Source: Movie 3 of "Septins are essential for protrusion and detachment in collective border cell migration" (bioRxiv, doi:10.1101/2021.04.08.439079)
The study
The authors knock down septins, a family of filament-forming GTPases, in the Drosophila ovary and examine border cells. These are a cluster of four to six motile cells around two non-motile polar cells, which forms at the anterior end of the egg chamber and normally travels between the nurse cells to the oocyte during stage 9.

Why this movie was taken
It is part of the live imaging used to examine septin knockdown in more detail than fixed tissue allows. A dissected egg chamber expressing Sep1 RNAi is filmed in culture medium with insulin and low-melt agarose. The driver is probably c306Gal4 (anterior and posterior follicle cells, including border cells), and the single greyscale channel is probably LifeActGFP, which labels F-actin; neither is stated for this movie. One panel, 30 frames, no printed clock; the frame interval is not given. The scale bar is unlabelled (20 µm in the matching figure panels).

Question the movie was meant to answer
How do the shape and position of the border cell cluster behave over time when Sep1 is knocked down?

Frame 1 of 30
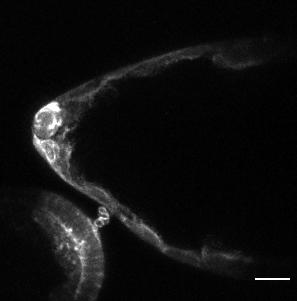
The border cell cluster is still at the anterior tip of the egg chamber, built into the follicular epithelium. Rounded cells with the strongest signal, probably F-actin, sit there, and no cell body has moved in among the nurse cells. The large dark interior is the nurse cell compartment, which presumably lacks the driver. Around it the anterior follicle cells form a thin sheet, consistent with the flattening of stretch cells in stage 9, when border cells normally leave. Part of a neighbouring egg chamber, with taller follicle cells, lies alongside.

From other work, polar cells secrete Unpaired, and JAK/STAT signalling turns their neighbours into border cells. Oocyte-derived ligands acting through PVR and EGFR bias Rac-driven protrusion, E-cadherin grips the nurse cells, and actomyosin contraction helps the cluster detach and stay compact. Septins assemble into filaments at membranes and can organize cortical actin and myosin, so Sep1 loss could affect protrusion, cluster shape or detachment.

Signal is dense along the cluster's outer edge and its nurse-cell-facing side, and faint ragged extensions reach inward nearby, either border cell protrusions or neighbouring follicle cell edges. One frame cannot separate a cluster about to leave from one that is stalled.

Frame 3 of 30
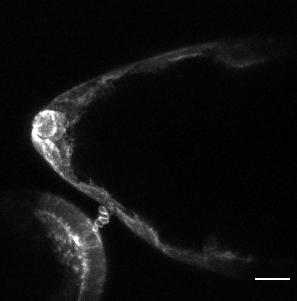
The border cells are remodelling their cortex and contacts in place, but the cluster has not left the anterior tip. The large rounded body is about 17–20 µm across, taking the scale bar as 20 µm. That is nearly twice the width of the cell beside it, and a smaller ring lies inside, so it is probably several cluster cells rather than one. The dense signal, probably F-actin, that capped one side of it spreads around its edge and is now strongest along the outer margin and at the junction with the next cells. A narrow gap opened between this body and the adjoining cells, then closed, so this was not detachment.

Dimmer rounded lobes now bulge from the nurse-cell-facing side. They may be border cells rounding inward or cells turning into the optical plane; a focus shift could also explain part of the gap's closing. The thin inward extension nearby has become indistinct, and no front protrusion has replaced it. Probably actomyosin is still turning over without Sep1, but this has not yet produced a lead protrusion or forward movement. Three frames are too few to call that a stall.

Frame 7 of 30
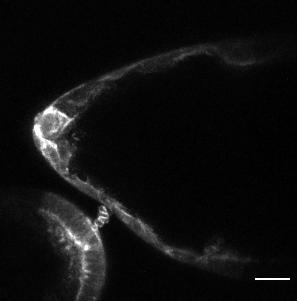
The cluster is still anchored at the anterior tip, but its large rounded body is changing shape and filling out a corner toward the nurse cells. The signal, probably F-actin, breaks into shifting cortical patches, gathers on the nurse-cell-facing side, and by now lines a point where the body meets the inner edge of the dim follicle cell on that flank. That cell's inner edge was already visible as a thin line ending at the body from frame 4, so the corner is more likely a shared junction, perhaps pulled into an angle by tension, than a free protrusion between the nurse cells. A short, Rac-driven protrusion along that junction cannot be excluded.

The gap beside the cells on the other flank reopened for several frames and has now largely closed, while the outer margin stayed continuous. That contact therefore probably loosens and re-forms without freeing the cluster. The inward lobes in my last note did not persist, which favours cells passing through the focal plane over inward movement. Cortical actin remains active under Sep1 RNAi, with no net advance so far.

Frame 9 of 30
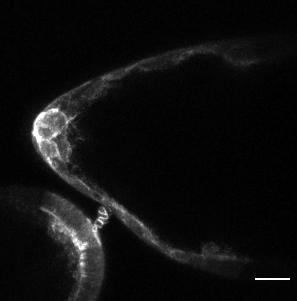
The large rounded body loses its corner and rounds up against the anterior tip, so the shape change in my last note was not the start of forward movement. Its signal, probably F-actin, breaks into patches, leaving a short streak apart from the body, then forms a nearly continuous rim that is strongest on the outer side. Inside the rim a large outline and a small one sit together, as expected if the body is several cells. Cortical actomyosin tension probably drives the rounding, though different cells turning into focus could look the same.

Where the corner was, a thin spike remains, pointing toward the nurse cells and reaching about as far as the earlier point. It lies on the inner edge of the dim flanking follicle cell, so it may belong to that cell or to the contact between the two rather than to a border cell. Finer threads fringe the inner face of the dim cell on the other side. These are probably filopodia-like, since the nurse cells presumably lack the marker. Actin thus still seems able to build fine extensions in this tissue under Sep1 RNAi; none has widened into a lead protrusion, and the cluster has not advanced.

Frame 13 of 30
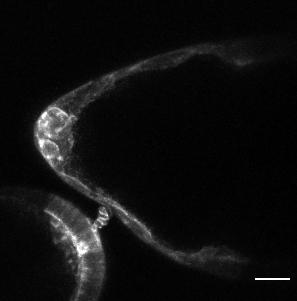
The border cells keep cycling their cortex without leaving the anterior tip, and the fine extensions in my last note do not mature. The spike beside the large body shortens within a frame or two to a blunt stub, but it keeps the same spot, moving by less than about 2 µm. That fits a fixed corner of the dim flanking cell, or a lasting contact with it, at least as well as a transient border cell protrusion. On the other side, the neighbouring dim cell's long threads give way to a smoother, finely fringed inner edge.

The large body first builds a nearly complete rim of signal, probably F-actin, strong on its inner side. It then loses continuity there, leaving patches and a short inner streak. Meanwhile the smaller cell beside it rounds into a distinct ring about 10 µm across, and a narrow gap separates the two before partly closing. Rising cortical tension, probably from actomyosin, could round the cells and loosen their contact, then relax. The outer margin stays continuous and neither body advances, so the cluster has not detached.

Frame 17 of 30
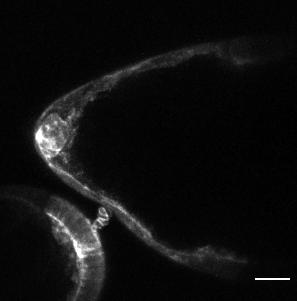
The rounded body begins to slide along the anterior tip, over its smaller neighbour, without leaving the tip. The signal, probably F-actin, first outlines two cells side by side within it, which supports reading it as several cells. Their outlines then give way to a tighter ring above the smaller neighbour. In the last step the separate outlines merge into one mottled mass with its densest signal against the outer margin. The edge of the body on the far flank has by now drawn back by about 5 µm, and a dim space separates it from the follicle sheet there, suggesting that this contact has loosened.

The group is only slightly shorter along the tip, so this is a shift in position more than a strong compaction. Actomyosin contraction and cell–cell adhesion could pull the body toward its neighbour, leaving actin concentrated where the cluster still meets the tip; a turning cluster or a small focus shift could also merge the outlines so suddenly. The nurse-cell-facing side carries only fine fringes and a ragged extension on the flank, with no broad lead protrusion. Local loosening is thus visible, but not detachment.

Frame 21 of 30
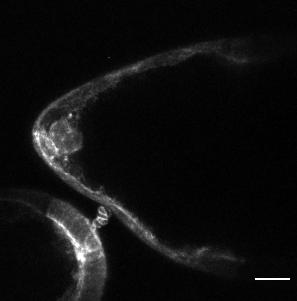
The rounded body of the border cell cluster keeps sliding off the follicle sheet and now shifts inward, the first progressive displacement toward the nurse cells. The mottled mass first resolves into a bright-rimmed cell at the tip and a dimmer body beside it. That body then bulges inward step by step, by about 6 µm or a third of its own diameter, and the dim space behind its upper flank widens. This space stays brighter than the nurse cells, so a flanking follicle cell probably fills it. The loosening in my last note may therefore have led into partial detachment.

The body still touches the tip cell, which could be a lagging border cell or a neighbouring follicle cell. Signal, probably F-actin, weakens across the cluster and dips at the tip before partly recovering, so relaxing anchorage is only a possibility. A ragged extension shrinks to a bright spot, but it stays on the flank, next to the follicle cell edge, while the body moves away, so it probably belongs to that edge rather than to a border cell. The body's own front stays blunt. Perhaps contraction or cell rounding, rather than a sustained lead protrusion, moves the body. The steady step-by-step movement favours real displacement over a sudden focus change, though a turning cluster could look similar.

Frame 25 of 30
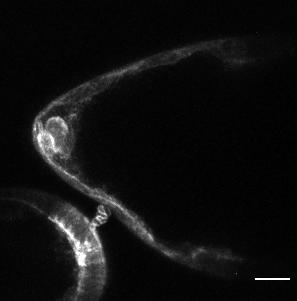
The border cells swing back along the tip and give up part of the inward displacement, so the cluster rearranges in place instead of travelling toward the oocyte. The inward body first holds its position, farthest from the sheet at frame 22, and resolves into two overlapping rounded outlines. It then draws back toward the tip while a bright-rimmed lobe rises on its upper flank, about 8–10 µm back toward the follicle sheet, narrowing the dim space there. My last note's possible partial detachment therefore did not progress. The exchange of outlines suggests that the cluster also turns; in other border cell clusters, a rotating mode with little forward speed is known (PMC5382290). Some cells may also have passed through focus, but the return is gradual over several frames.

The tip cell now has its own complete rim, and a thin dark line partly separates it from the outermost sheet, suggesting that it belongs to the cluster. The strongest signal, probably F-actin, lies where this cell meets the inner body for most of the interval, so adhesion and actomyosin tension may be pulling the body back. The extension stays small on the flanking cell's edge and no broad lead protrusion forms: under Sep1 RNAi the cells stay dynamic but make no lasting advance.

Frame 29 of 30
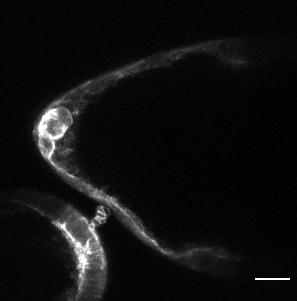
The border cells pull back fully against the anterior tip and spread along it, so the cluster is again close to where it began. The inner body first broadens and slides along the tip, leaving only a faint haze where it had bulged inward, while a dense knob appears where it meets the outer sheet. The bright group lengthens along the tip from about 34 to 43 µm, close to its extent at the start, so this is re-seating rather than compaction. One cell then resolves as a ring within the body, beside a dimmer lobe. Its rim, probably F-actin, strengthens step by step, first on the outer side and then along the lower and inner edges.

This build-up could reflect cortical actomyosin tension rounding the cells while adhesion holds them to the tip cell, which stays attached below. The neighbouring egg chamber brightens far less over these frames, so the change is mostly in the cluster, though a tissue shift of about 1 µm means a slightly different plane may contribute. A short spike persists on the inner flank, where the earlier extension lay, without widening into a lead protrusion. The cluster thus rearranges without migrating under Sep1 RNAi, but this movie alone, without a frame interval, cannot attribute that to Sep1 loss.

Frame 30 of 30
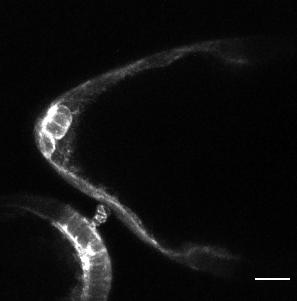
The border cells end the movie still attached at the anterior tip, with no net migration. The ring and dimmer lobe of my last note are replaced by two smooth, rounded cells side by side, sharing one thin, fairly straight junction. A straight junction suggests similar pressure in the two cells, probably with E-cadherin adhesion holding them together. They are probably border cells, though polar cells, which also sit as a pair, cannot be excluded.

The signal, probably F-actin, is now densest where the pair meets the outer sheet and weaker on its nurse-cell side, so the contact with the tip appears actin-rich. The tip cell keeps its rim below, and only a thin spike persists on the inner flank, at the edge of the flanking cell, with no broad lead protrusion.

The egg chamber wall and the neighbouring chamber also shift by about 1 µm within this one frame, so a change of plane probably explains much of the switch. The two cells may therefore have been there before, and the new outlines alone do not show a rearrangement.

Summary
Border cells normally leave the anterior epithelium by combining guided Rac protrusion, E-cadherin grip on nurse cells and actomyosin contraction. Septins could support these through cortical actin and myosin. No clock or interval is given, so times are frames; sizes take the scale bar as 20 µm.

Under Sep1 RNAi, the cluster began at the anterior tip as a rounded body about 17–20 µm across, probably several cells, beside a smaller cell (frame 1). The body filled out a corner against a dim flanking follicle cell (frame 7), then rounded up (frame 9). From about frame 14 it slid along the tip and off the follicle sheet on one flank, bulging inward by about a third of its diameter (frames 17–21). It was farthest from the sheet at frame 22, swung back as outlines exchanged places (frame 25), and re-seated along the tip (frame 29), ending as two smooth cells with a straight junction beside the tip cell (frame 30).

Signal, probably F-actin, kept redistributing, so the cells remained active without sustained advance. A thin extension near the body stayed at one place on the flank even when the body moved away, so it is probably the flanking cell's edge. Small plane changes probably contribute to abrupt outline changes, but the excursion itself was gradual.

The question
The movie answers partly. Position is clear: the cluster stays at the anterior tip, with only a reversible excursion (frames 14–27) and no net migration (frames 1 and 30). Shape changes with it: the bright group is elongated along the tip at the start (about 43 µm, frame 1), shortest during the excursion (about 30 µm, frames 20–22) and elongated again at the end (frame 30). No broad lead protrusion forms. In the paper's control movie, by contrast, an already rounded cluster extends a wide lead protrusion and its centre moves about 1.2 cluster diameters in 30 frames, though that crop has no fixed landmark. In another Sep1 RNAi movie, a cluster at the tip puts out a long, thin protrusion, so the lack of protrusion here is not universal. The authors' text cites this movie for the 15–20% of Sep1 RNAi clusters that never detached. From this movie alone, delay, permanent stall, culture effects and Sep1 loss cannot be distinguished, and one plane cannot fully separate turning from sliding.

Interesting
1. Densest signal repeatedly lies where the cluster meets the outer sheet (frames 7, 17, 30), away from the nurse cells. It may mark contractile anchorage or failed detachment. Moderate confidence in the pattern, low in the cause. Test: image myosin, E-cadherin and F-actin in 3D with controls; laser-cut the contact and measure recoil.

2. The body's edge slid about 13 µm away from one flank of the follicle sheet and back (frames 14–27). Motility may be intact while invasion fails: in other work, slbo mutant border cells form round clusters at the anterior whose cells move back and forth without front extensions (PMC9519887). High confidence in the excursion, low in the mechanism. Test: track single nuclei in z-stacks in control and Sep1 RNAi, and ask whether restoring a lead protrusion turns such excursions into detachment.

3. In the neighbouring chamber, signal rises through the movie along the follicle cells' inner, presumably apical, side and by a similar fraction on their outer side (frames 1, 17, 30). This could be actin accumulation, a culture response or drift of the plane; it is not specifically apical. Low confidence. Test: z-stacks with a membrane reference marker, in control and Sep1 RNAi chambers.

